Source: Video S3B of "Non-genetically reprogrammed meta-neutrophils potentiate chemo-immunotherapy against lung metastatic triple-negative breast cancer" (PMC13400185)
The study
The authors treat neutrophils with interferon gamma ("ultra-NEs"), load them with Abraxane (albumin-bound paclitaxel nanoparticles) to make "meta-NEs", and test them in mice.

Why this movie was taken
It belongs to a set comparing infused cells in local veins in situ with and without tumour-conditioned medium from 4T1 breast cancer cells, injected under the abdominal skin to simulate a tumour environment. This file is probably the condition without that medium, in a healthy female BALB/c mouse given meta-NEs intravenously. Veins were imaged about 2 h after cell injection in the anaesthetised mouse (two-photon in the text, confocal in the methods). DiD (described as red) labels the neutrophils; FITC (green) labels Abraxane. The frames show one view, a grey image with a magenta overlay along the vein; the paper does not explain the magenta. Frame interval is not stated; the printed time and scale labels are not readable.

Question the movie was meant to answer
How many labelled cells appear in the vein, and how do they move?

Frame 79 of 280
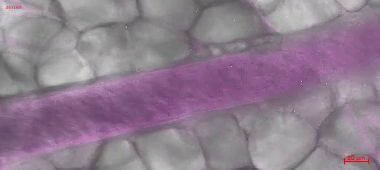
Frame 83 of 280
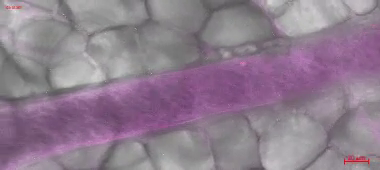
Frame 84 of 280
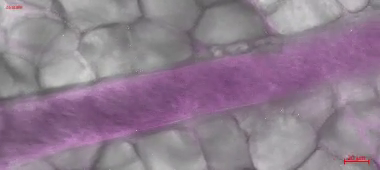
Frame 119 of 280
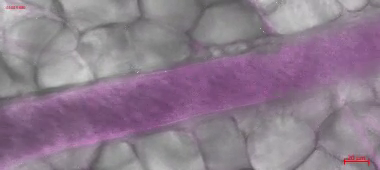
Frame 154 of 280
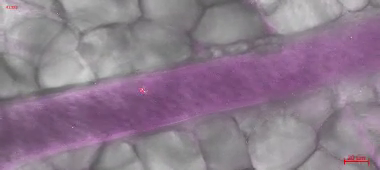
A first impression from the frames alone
The printed time may count down, so the direction of time, and therefore of flow, needs checking. The printed stamp is clearly longer up to about frame 120 and shorter from frame 128 onward. A rising clock normally gets longer when it passes a minute, so the change suggests a countdown, a reversed file or a change of label format. I cannot read the digits. If the file is reversed, every statement that cells advance toward the far end is inverted, and a cell shed from the wall would look like one arriving. The slant of the cells is an independent test, because it arises within a single frame and does not depend on frame order. With ordinary top-to-bottom scanning the slant fits the file-order direction, which argues against reversal, but the scan direction is not stated.

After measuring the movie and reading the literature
Movie clock runs backwards; flow direction stays uncertain
The clock printed on this one movie of injected neutrophils in a mouse vein counts down from about 1 min 32 s to about 18 s, but the slant of the cells and the shape of tissue twitches hint at ordinary forward playback, so the true flow direction cannot be fixed from the file alone.

The test that would settle flow direction, reading scan direction and times from the original file, could not be run, and my attempt to tie tissue jerks to file order was null. What is firm is narrower: in this one file the printed clock counts down.

The stamp shortens at frame 123 after four wide-label frames. Its ones-of-seconds digit repeats every 38 frames, so a frame is about 0.26 s. I rendered possible times in a plain font and fitted them. A falling clock beats a rising one in 7 of 7 blocks; six fall on one common clock and the first block is ambiguous by 10 s. The long-label and short-label halves give the same rate and meet at one minute where the minutes vanish. Both exceed 40 block-shuffled orders. The clip runs from about 1:32 to 0:18.6.

Does blood therefore flow the other way? In file order cells jump right by about 212 pixels per frame: 12 matched pairs, none in the mirror direction. A microscope that draws line by line shears moving cells, and 55 of 57 larger detections lean as rightward movers would under top-to-bottom drawing. A reversed file with ordinary drawing predicts the opposite lean, so reversal also requires an upside-down image. The lean is shallower than expected for the step size, which needs a scan filling only part of each interval; I could not verify that.

Tissue jerks hint at the drawing direction. Read downward, the steepest step is a rise in 50 of 75 event frames and a fall in 16; 10 of 10 near-complete pulses start more steeply than they relax. Abrupt start and slow relaxation suit muscle or breathing in forward time, but this is inference: no breathing was recorded, no period emerged, and the other movies do not show the asymmetry. Dimming in file order is weak support, since drift also dims.

So the clock points to reversal, while optics and tissue lean to true order. I put true order at about 55% and reversed plus upside-down at about 40%. The cause of the countdown is untested.

The passages, Figure 3 and supplement captions read give no frame interval, scan direction or flow direction. Speed magnitudes and counts do not depend on playback direction. Side note, not pursued: the 12 matched pairs imply about 650 micrometres per second, above the roughly 120 plotted in Figure 3G, but the matching window selects fast cells, so this does not test that figure. The nearest papers opened, PMC6610068 and PMC9022085, cover scan direction in line scans. This is a handling caution, not biology.

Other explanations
(1) Frames reversed on export AND the image scanned or shown upside down (flip or 180-degree scan rotation). For: directly explains the clock; scan rotation is an ordinary setting. Against: needs a second unstated operation and makes the jerks ramp slowly and stop abruptly. About 40%.
(2) Reversed file with ordinary top-to-bottom scanning. Against: predicts a slant opposite to the file-order steps; 55 of 57 larger cells and the 12-to-0 matched pairs say otherwise. About 3%.
(3) Time rises and only the label format changes. Against: 7 of 7 blocks favour a falling clock and the two formats meet at 60 s. Below 2%.
(4) Negative relative time whose minus sign is lost in compression, frames in true order. No clear dash in the mean stamp, but resolution cannot exclude one. One untested mechanism inside the 55%.
(5) Compression noise in the stamp. Against: fits exceed the block-shuffle and circular-shift nulls. Below 1%.

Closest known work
PMC13400185 (source, opened by keyword passages): same movie and speed plot; silent on the clock in the passages read. PMC6610068 (opened by keyword passages): apparent red-cell size and velocity in laser line scans depend on scan velocity and direction; same principle as the slant argument here, but line scans and no reversed movies. PMC9022085 (opened by keyword passages): line-scan velocity algorithms with a sign for scan direction relative to flow; same principle, no file-order question. PMC3543396 (title and opening only, not opened): filtering movement artefacts in two-photon movies. Left as new: only the falling clock in this one file, and the unresolved direction. That is a file-handling note.

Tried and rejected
Blood-texture correlation between frames: only a zero-lag peak, uninformative. Red signal two frames apart: weaker and mixed, 6 right and 6 left pairs; three frames apart 5 right and 8 left, as expected if cells leave the field, but no support. Not all one-frame same-streamline pairs go right: 20 right, 3 left, the left ones short (15-28 px). Folding jerks at a breathing period: no convincing period. Jerk continuity across frames: null. Jerk asymmetry in other movies: absent in mmc8, opposite count in mmc5, too few events in mmc7. mmc5 as a clock control: stamp undecodable, no consistent cell matches, though its slant is also positive. Dimming: mmc5 magenta and mmc8 magenta also fall in file order, mmc7 falls then jumps up, so not a clean time arrow. 'Time rises with a new label format': rejected.

